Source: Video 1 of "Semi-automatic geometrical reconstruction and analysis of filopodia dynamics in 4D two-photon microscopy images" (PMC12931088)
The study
The authors describe a semi-automatic workflow in the Amira software for tracing filopodia in 3D images and tracking them over time, developed on photoreceptor axon terminals in cultured, developing Drosophila pupal brains.

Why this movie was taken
It shows one R7 photoreceptor neuron with its filopodia reconstructed at every time step. Single neurons are labelled by MARCM with the membrane marker CD4-GFP. It is a single panel: the grey-white volume rendering is the two-photon fluorescence, and the coloured lines with a ball at each end are traced filopodia running between base and tip. Colour probably marks the identity of a tracked filopodium, but the paper does not say so for this movie. No drug or mutation is mentioned. The paper's recordings are 60 min long, one 3D stack per minute, with voxels of 0.1 × 0.1 × 0.5 µm. The exact pupal stage is not given, and no clock or scale bar is visible in the frames seen. Whether the viewpoint is fixed is not stated.

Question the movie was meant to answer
How do the filopodia of a single R7 axon terminal behave over time, and how do the traces correspond to the imaged structure?

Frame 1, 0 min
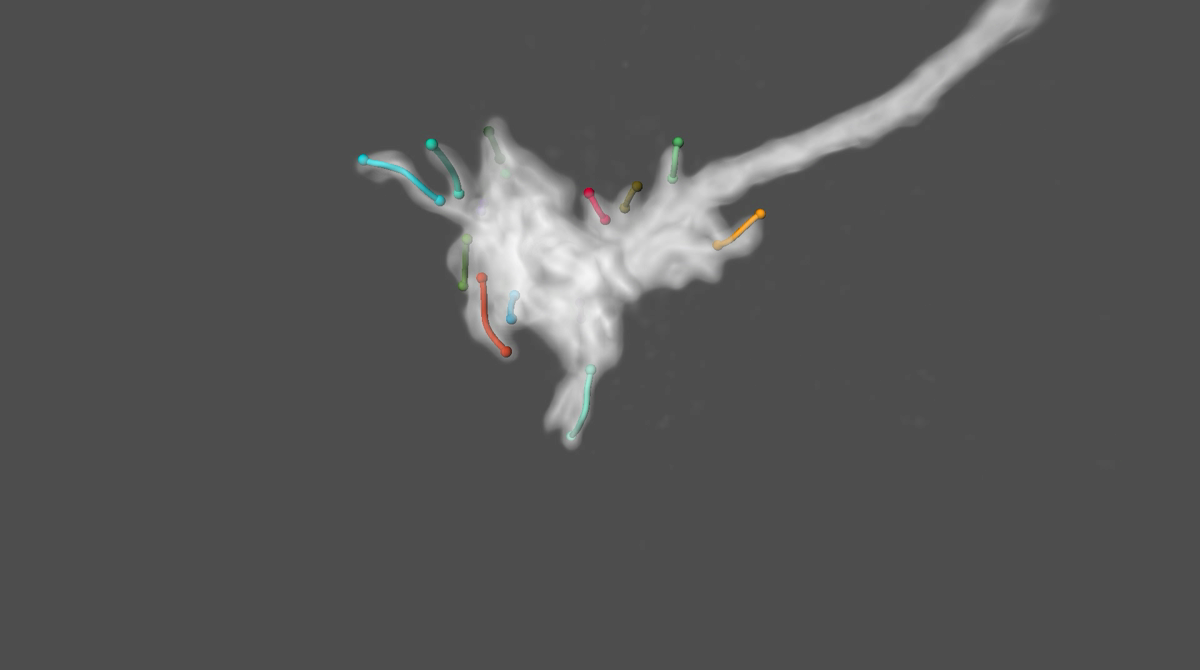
The system is the axon terminal of one R7 photoreceptor, wiring itself into a cultured pupal fly brain. From other work, R7 carries signals from the eye to the medulla, and its developing terminal extends actin-based filopodia, thin protrusions that lengthen and retract over minutes. They explore the surroundings, and later in pupal life some help choose synaptic partners, with a few stabilised while most are lost. CD4-GFP coats the membrane of this cell, so neighbouring neurons and possible partners are present but unseen. The actin inside is not labelled either, so its activity must be inferred from changes in protrusion shape.

Here the terminal is already expanded and active in outline: a single smooth axon shaft widens into a lobed, ruffled body, narrowed between a smaller part next to the shaft and a larger part farther along. About a dozen traced filopodia leave both parts in several directions, so exploration is not confined to one leading tip. The longest traces lie on the larger part, where one protrusion is forked and only one prong is clearly traced; several others are short stubs. A single time point cannot separate growing, retracting and stable filopodia. Following each base and tip will measure their turnover and lifetimes.

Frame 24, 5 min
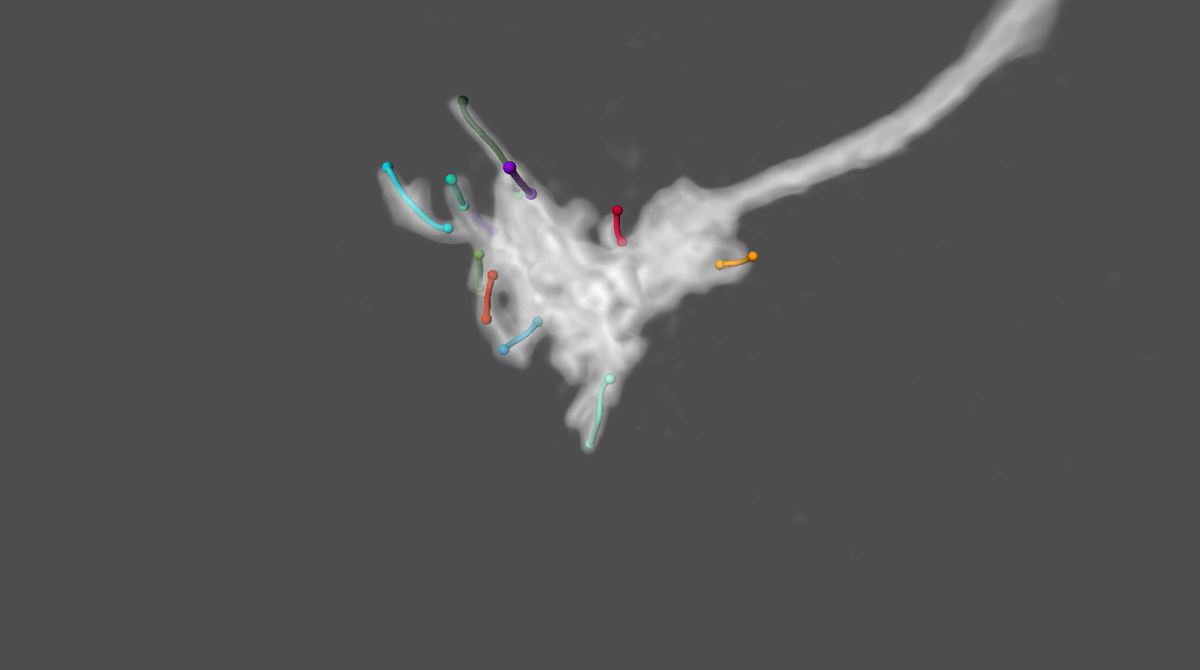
The terminal is turning over its filopodia while its main body and shaft hold their shape, so remodelling is local. The protrusion at the top corner of the larger part changes most: it stays short for about three minutes, then roughly doubles in traced length by 5 min, with membrane signal along its whole length. A new short filopodium has appeared beside its base since 4 min. Actin assembly at the tip probably outpaced its rearward flow there, though a swing out of depth could add apparent length.

The smaller part is losing filopodia. The one in the notch between the parts is gone by 4 min, and the one beside the shaft by 5 min, leaving only a rounded membrane bump, as expected of retraction.

Several stubs are traced for a single minute, either brief attempts or borderline ruffles. By contrast, the traced prong of the fork at the far bottom barely changes. Filopodia of one cell thus differ in persistence, suggesting local control, but five minutes cannot show that any is stabilised.

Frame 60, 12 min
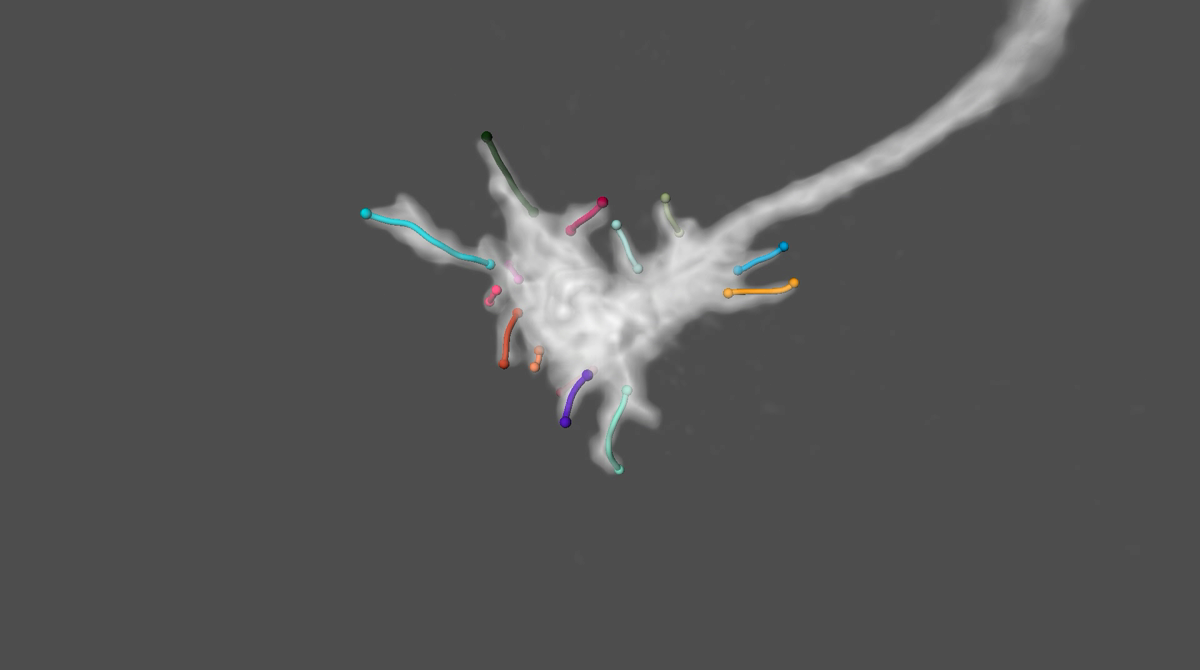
The terminal keeps exploring by swapping individual filopodia while its shaft and two-part body persist. The filopodium on the side farthest from the axon advances in a burst: it shortens by about a quarter to 7 min, then nearly doubles by 9 min and stays extended, with membrane reaching almost to its tip. Fast extension then holding suggests actin assembly briefly outran retrograde flow, then came into balance with it, though reorientation out of depth could contribute. The top-corner filopodium, by contrast, peaks at 8 to 10 min and then loses about a quarter of its length.

The smaller part, which was losing filopodia, is now gaining them: its remaining axon-facing protrusion regains its starting length by 6 min and is about double its 5 min length by 12 min, and others emerge in the notch from 8 min and near the shaft from about 10 min. Meanwhile, the larger part loses the short filopodium beside the top-corner one by 9 min, and one on its lower edge shortens abruptly at 8 min. A new one appears on the outer side of the fork at 8 min and persists. The fork itself changes: its untraced outer prong merges into the traced one by about 8 min, and a different untraced spur then grows from the inner side, unless the fork has simply turned. Outgrowth and retraction thus coexist in one cell, pointing to local control, but survival alone does not show synaptic stabilisation.

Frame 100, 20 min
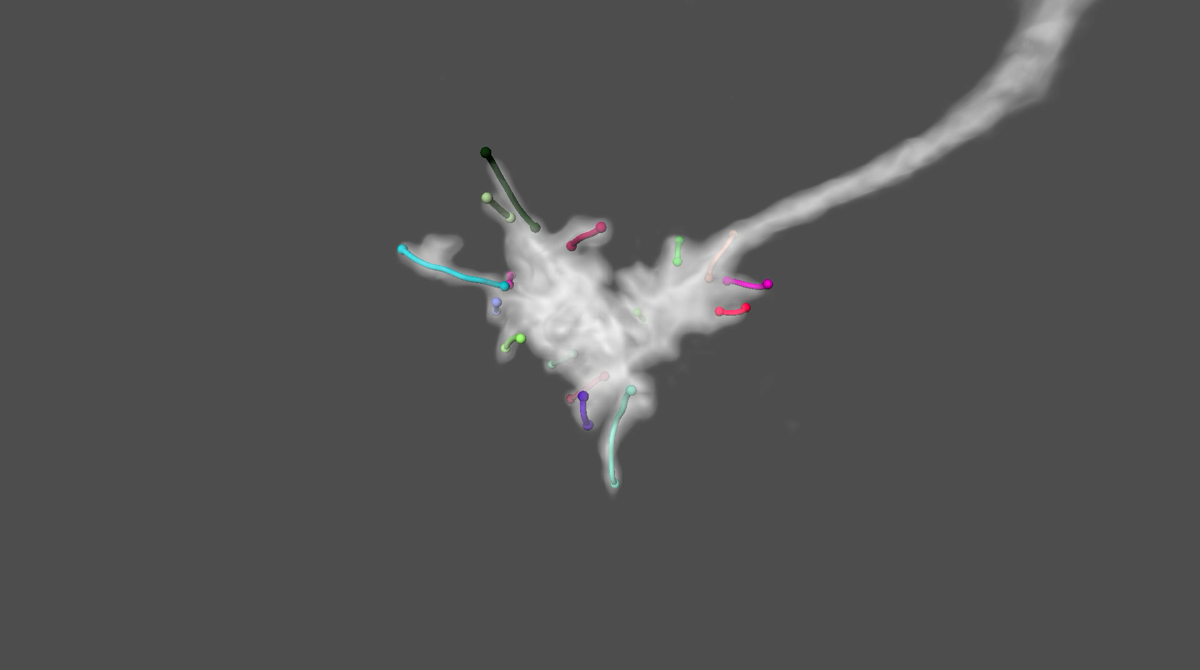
The terminal keeps replacing short filopodia while a few long ones adjust their length. On the smaller part, the notch filopodium is gone by 13 min, and one of the side pair near the shaft shrinks to a stub at 14 min before a new one grows at almost the same site. The other member of the pair keeps a finger of membrane in place while its trace identity changes at 15 and 18 min, so part of the apparent turnover is probably relabelling. Local membrane may still initiate protrusions repeatedly there. Brief protrusions on that part's lower edge are traced only at about 16 and 17 min.

The bottom of the larger part shows opposite fates side by side. The surviving fork prong straightens and slowly lengthens to 19 min. The untraced spur on its inner side blunts to a broad bump, sharpens briefly at 19 min and blunts again, while the filopodium on its outer side, present since 8 min, lengthens to 15 min and then loses over half its length at 19 min. They might be competing for actin or membrane, though neither is measured here. The top-corner filopodium shortens to 16 min, then regains length by 20 min, so shortening need not mean elimination. The filopodium farthest from the axon pulls back at 13 to 14 min, recovers by 17 min and pulls back again, keeping a broad side lobe near its tip, so its earlier extension was not locked in. A shorter one on the larger part's notch-facing edge, first traced at 12 min, persists throughout.

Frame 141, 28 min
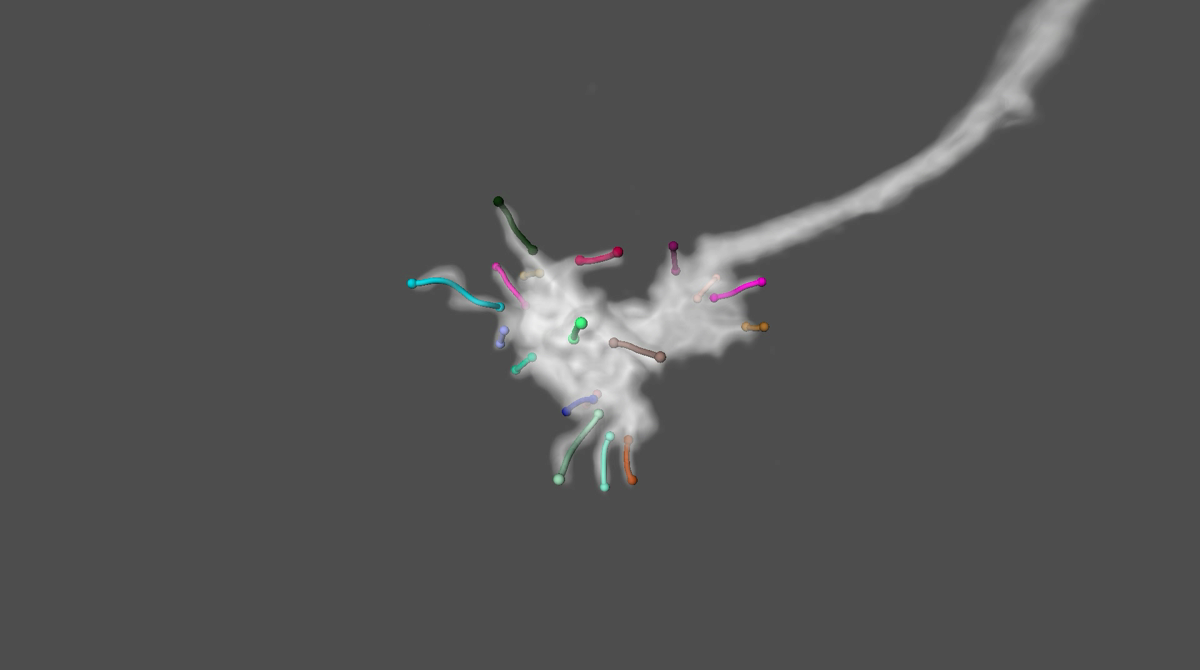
The terminal is redistributing its outgrowth at the bottom of the larger part, where filopodia fan out around the shortening fork prong. On the prong's outer side, where the earlier filopodium had collapsed at 19 min, one is traced at 21 min, dips at 23 min and has regrown by 25 min, either regrowth or the same filopodium relabelled. Another appears on the prong's inner side at 24 min, peaks around 25 to 27 min, then shortens. The prong roughly halves from 22 to 27 min, partly because its base moves outward, so body membrane may be filling in around it. The spur on its inner side was not finished: it flares again at 21 to 23 min, just before the newcomer appears there.

The top-corner filopodium fluctuates and ends about a third shorter. The one farthest from the axon instead lengthens to about 27 min, after the fan has formed, and drops by about a quarter only at 28 min, ending bent. The fan's growth therefore did not depend on that filopodium giving up length, which weakens the idea of one shared pool of actin or membrane; independent fluctuations would explain the pattern. New protrusions also appear on the body's face and, from 24 min, between the two parts. The smaller part still swaps short filopodia at similar sites while one beside the shaft persists.

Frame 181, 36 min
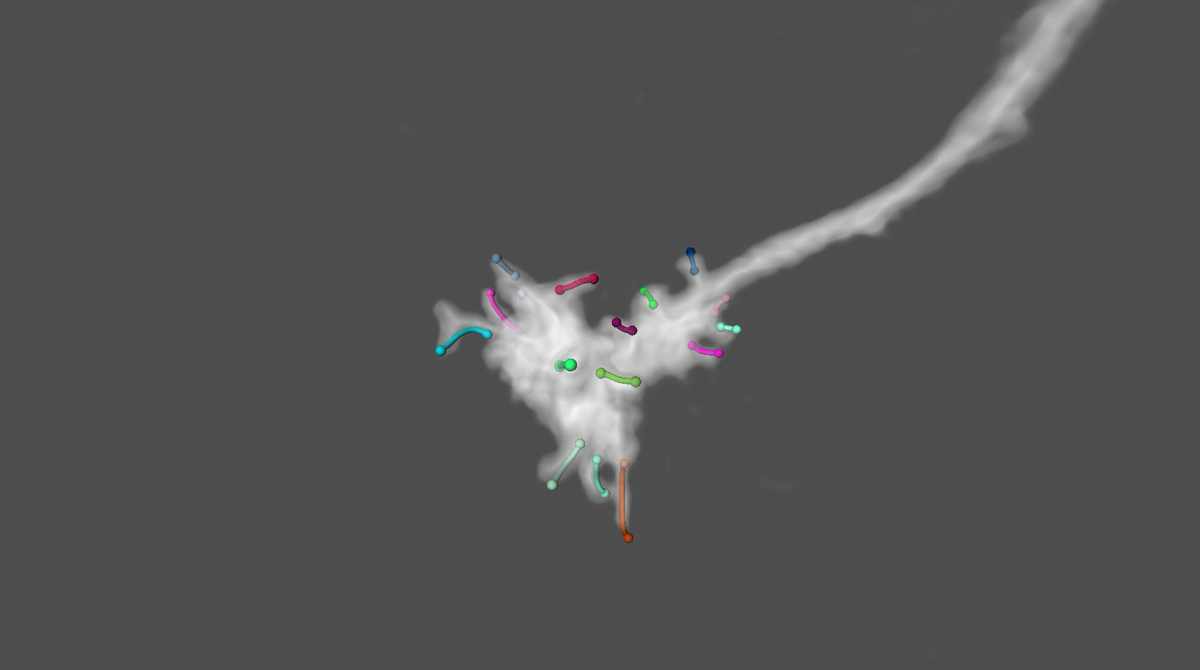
The terminal is concentrating its farthest reach in one filopodium at the bottom, while neighbours shrink. In the three-member fan there, the filopodium nearest the smaller part fluctuates until 34 min, then jumps by about half between 35 and 36 min, with a thin membrane sheath along it. The middle one shortens after 32 min and curls, and the outer one shortens gradually. Local actin assembly probably rose in the winner; competition for actin remains possible but untested.

The outer edge of the larger part loses two short filopodia by 32 min and a third by 35 min. Farthest from the axon, the shortened filopodium now has a forked tip, and its trace changes branch at 36 min, so this apparent swing is not simple retraction. The top-corner filopodium shortens, rebounds at 34 min, then is replaced at 36 min by a short trace at the same site, either loss and regrowth or reassigned identity. The smaller part looks narrower but still initiates protrusions, including one by the shaft from 35 min.

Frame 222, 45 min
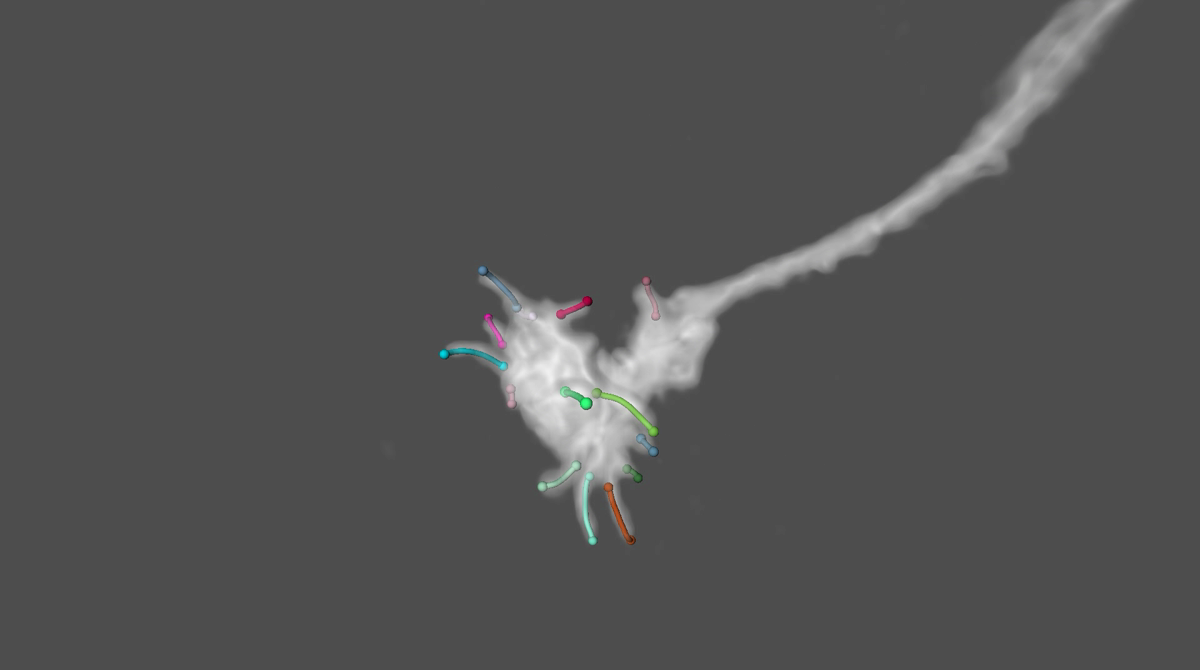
The terminal is shifting its exploration away from the smaller part, where filopodia are lost faster than they are replaced. The protrusions on the axon-facing side disappear in succession, and the notch filopodium and the one by the shaft are gone by 43 min, the latter leaving a rounded membrane bump. At 45 min one trace remains, near an earlier filopodium's site, so it may be the same one relabelled.

The bottom fan's lead was brief. The leading filopodium peaks at 38 min, loses over a third of its length by 40 min, then fluctuates, while its middle neighbour straightens and lengthens to match it. Both grew to 38 min, which weakens strict competition for actin and favours local balances of assembly and retrograde flow.

The filopodium between the parts roughly doubles after 39 min. Farthest from the axon, the untraced branch is resorbed by 42 min while the traced one survives. The top-corner filopodium regrows, but several outer-edge sprouts last only minutes.

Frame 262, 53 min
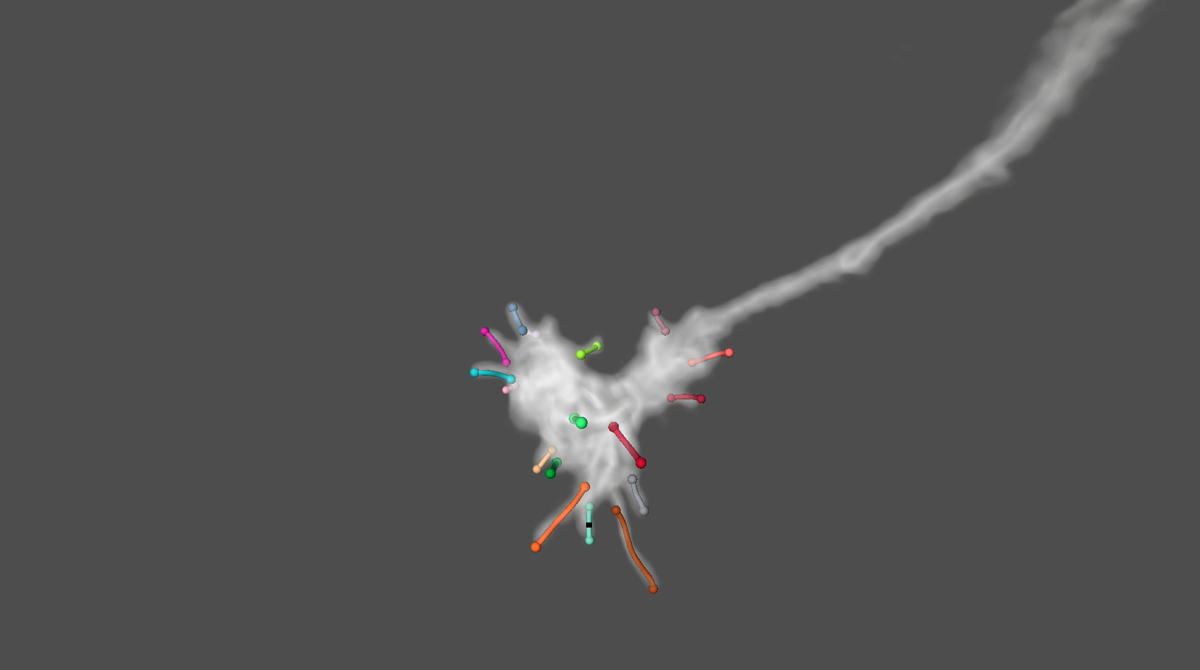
The terminal's exploration swings back: the smaller part starts filopodia again, while two at the bottom push out on either side of a shrinking neighbour. The smaller part's loss of filopodia was therefore temporary, correcting my suggestion that exploration was shifting away from it. Short traces appear on its axon-facing side at 47 min and repeatedly from 50 min, with two present at 53 min, and another lies along the base of the shaft at 50 to 51 min. Most last only a minute or two, while the one on the notch side near the shaft nearly vanishes at 50 to 51 min and then recovers.

In the bottom fan, the filopodium nearest the smaller part dips to 49 min and then nearly doubles. The middle one shortens in steps to about half its 47 min length by 53 min. The outer trace is replaced at 50 min by another at its site, which roughly doubles by 53 min, either regrowth or the same filopodium relabelled. Such opposite fates among neighbours fit local actin control, although competition remains possible.

Long-tracked filopodia lose ground elsewhere. The one between the parts falls to about half its length at 49 min, when its trace identity changes, then partly regrows. The one on the larger part's notch-facing edge, tracked since 12 min, dwindles and is gone by 53 min. The top-corner filopodium and the one farthest from the axon shorten, while sprouts cluster on the larger part's lower outer edge from 47 min.

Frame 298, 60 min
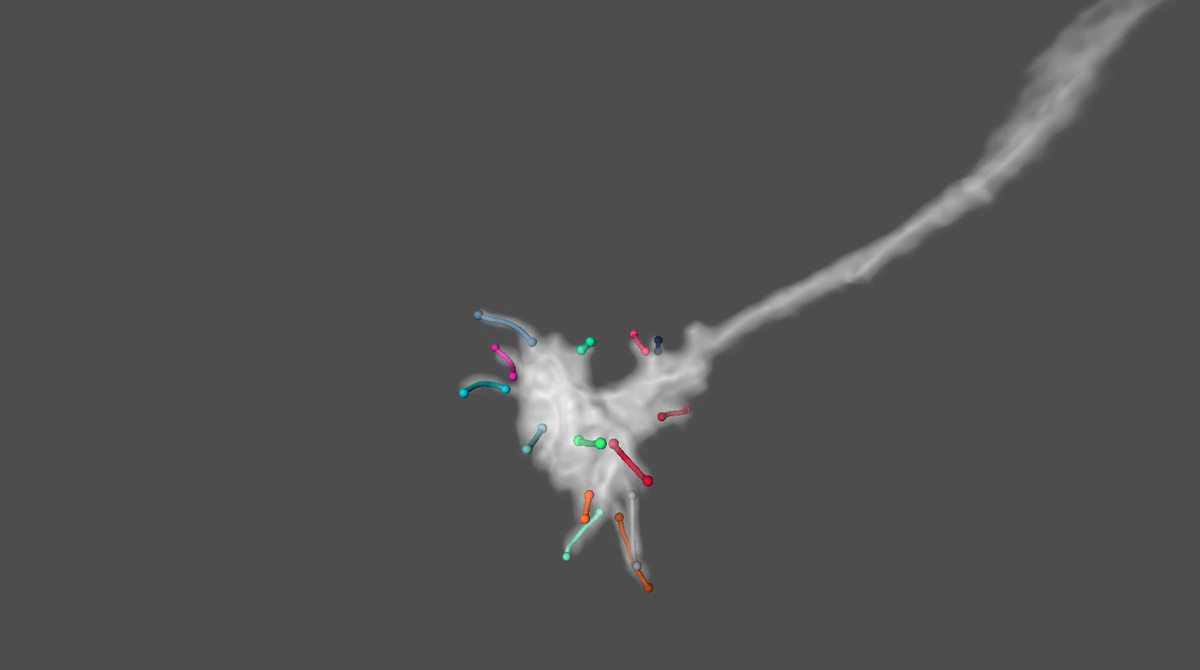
The terminal is still reallocating its outgrowth after an hour, and its gains reverse within minutes. At the bottom, the outer filopodium that had doubled by 53 min loses over half its length by 56 min, then lingers as a stub. Its middle neighbour lengthens by about half and by 60 min leans into the vacated space. The filopodium nearest the smaller part stays long, while a thin one beside it lengthens to 56 min, shrinks, then more than doubles at 60 min; the two overlap there, so that jump is less certain.

The top-corner filopodium and two outer-edge neighbours all lengthen to about 56 min, but only the first ends clearly longer, after losing about a third and partly regrowing. Growing together argues against strict competition and hints at a shared actin boost, though a tilt could mimic it.

On the smaller part's axon-facing side, one filopodium retracts into a rounded bump by 58 min while its neighbour persists. Lower outer-edge sprouts keep failing within a minute or two. The filopodium between the parts holds its length, but that alone does not show synaptic stabilisation. Beneath this turnover the body has become compact, with a projected outline roughly half that at the start; membrane may have been withdrawn or shifted, although a slow tilt would also reduce it.

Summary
An R7 axon terminal explores its surroundings through filopodia, which are known to lengthen when actin assembly at the tip outpaces retrograde flow and to shorten when it does not. CD4-GFP shows only the membrane, so those forces are inferred here. Over the hour the shaft and two-part body persisted, though the body became more compact, while filopodia turned over locally. Outgrowth and retraction coexisted from the first minutes: the top-corner filopodium doubled by 5 min while the smaller part lost filopodia, and the one farthest from the axon nearly doubled from 7 to 9 min. The initial fork lost its outer prong by about 8 min, as a new filopodium arose beside the survivor. That neighbour collapsed at 19 min, and a fan formed around the survivor at 21 to 28 min. Filopodia there repeatedly exchanged the lead until 60 min. The smaller part was nearly bare at 45 min, then began sprouting again from 47 min. Gains rarely lasted, so the terminal kept sampling without visibly committing to one direction.

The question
The movie answers the question partly. Behaviour is clear: roughly three quarters of the trace identities last under 8 min, and a few persist beyond 30 min while fluctuating in length. The fork survivor and the filopodium farthest from the axon are traced for the whole hour, although the latter's trace changed branch at 36 min. This mix resembles the transient (under 8 min) and stable (over 60 min) classes described for R7 growth cones [PMC4728134], but the stage here is not given. Correspondence is good where traces follow membrane protrusions outside the body, as at 12 and 45 min. It is weaker for traces crossing the body's face at 28 and 60 min, where one projection hides depth, and for the untraced prong at 0 min and spur at 12 min. Trace identity changed at persisting membrane at 15 and 18 min, and probably at 36, 49 and 50 min, so some lifetimes are underestimated.

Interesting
First, filopodial number changes less than its members do: about 12 traces at 0 min, 14 at 12 min, 18 at 28 min, and 14 at 45 and 60 min. This need not mean feedback, because a constant supply with each filopodium lost at its own rate gives a steady mean with Poisson scatter, as modelled for R7 terminals [PMC7067798]. Confidence in true buffering is low. Blind 3D counts in many cells, and after locally ablating filopodia, would test it.

Second, short filopodia recur at the same sites, notably the notch and the smaller part's shaft-side edge. Local nucleators such as Ena or formins might mark these sites. Confidence is low to moderate for recurrence, because some cases are relabelling, and low for mechanism. Imaging a tagged nucleator with F-actin would test it.

Third, the body's projected outline shrinks gradually by roughly half, and the adjoining shaft looks about 30% thinner. The traces keep the same thickness, so this is not a change of magnification, and fading at the edges would remove far less of the body. Membrane redistribution, tension or culture stress could contribute, as could a slow tilt. Confidence is moderate for the shrinkage in projection and low for its cause. Measuring 3D volume and shaft diameter with a second cytosolic marker would help, as would comparing undisturbed brains.

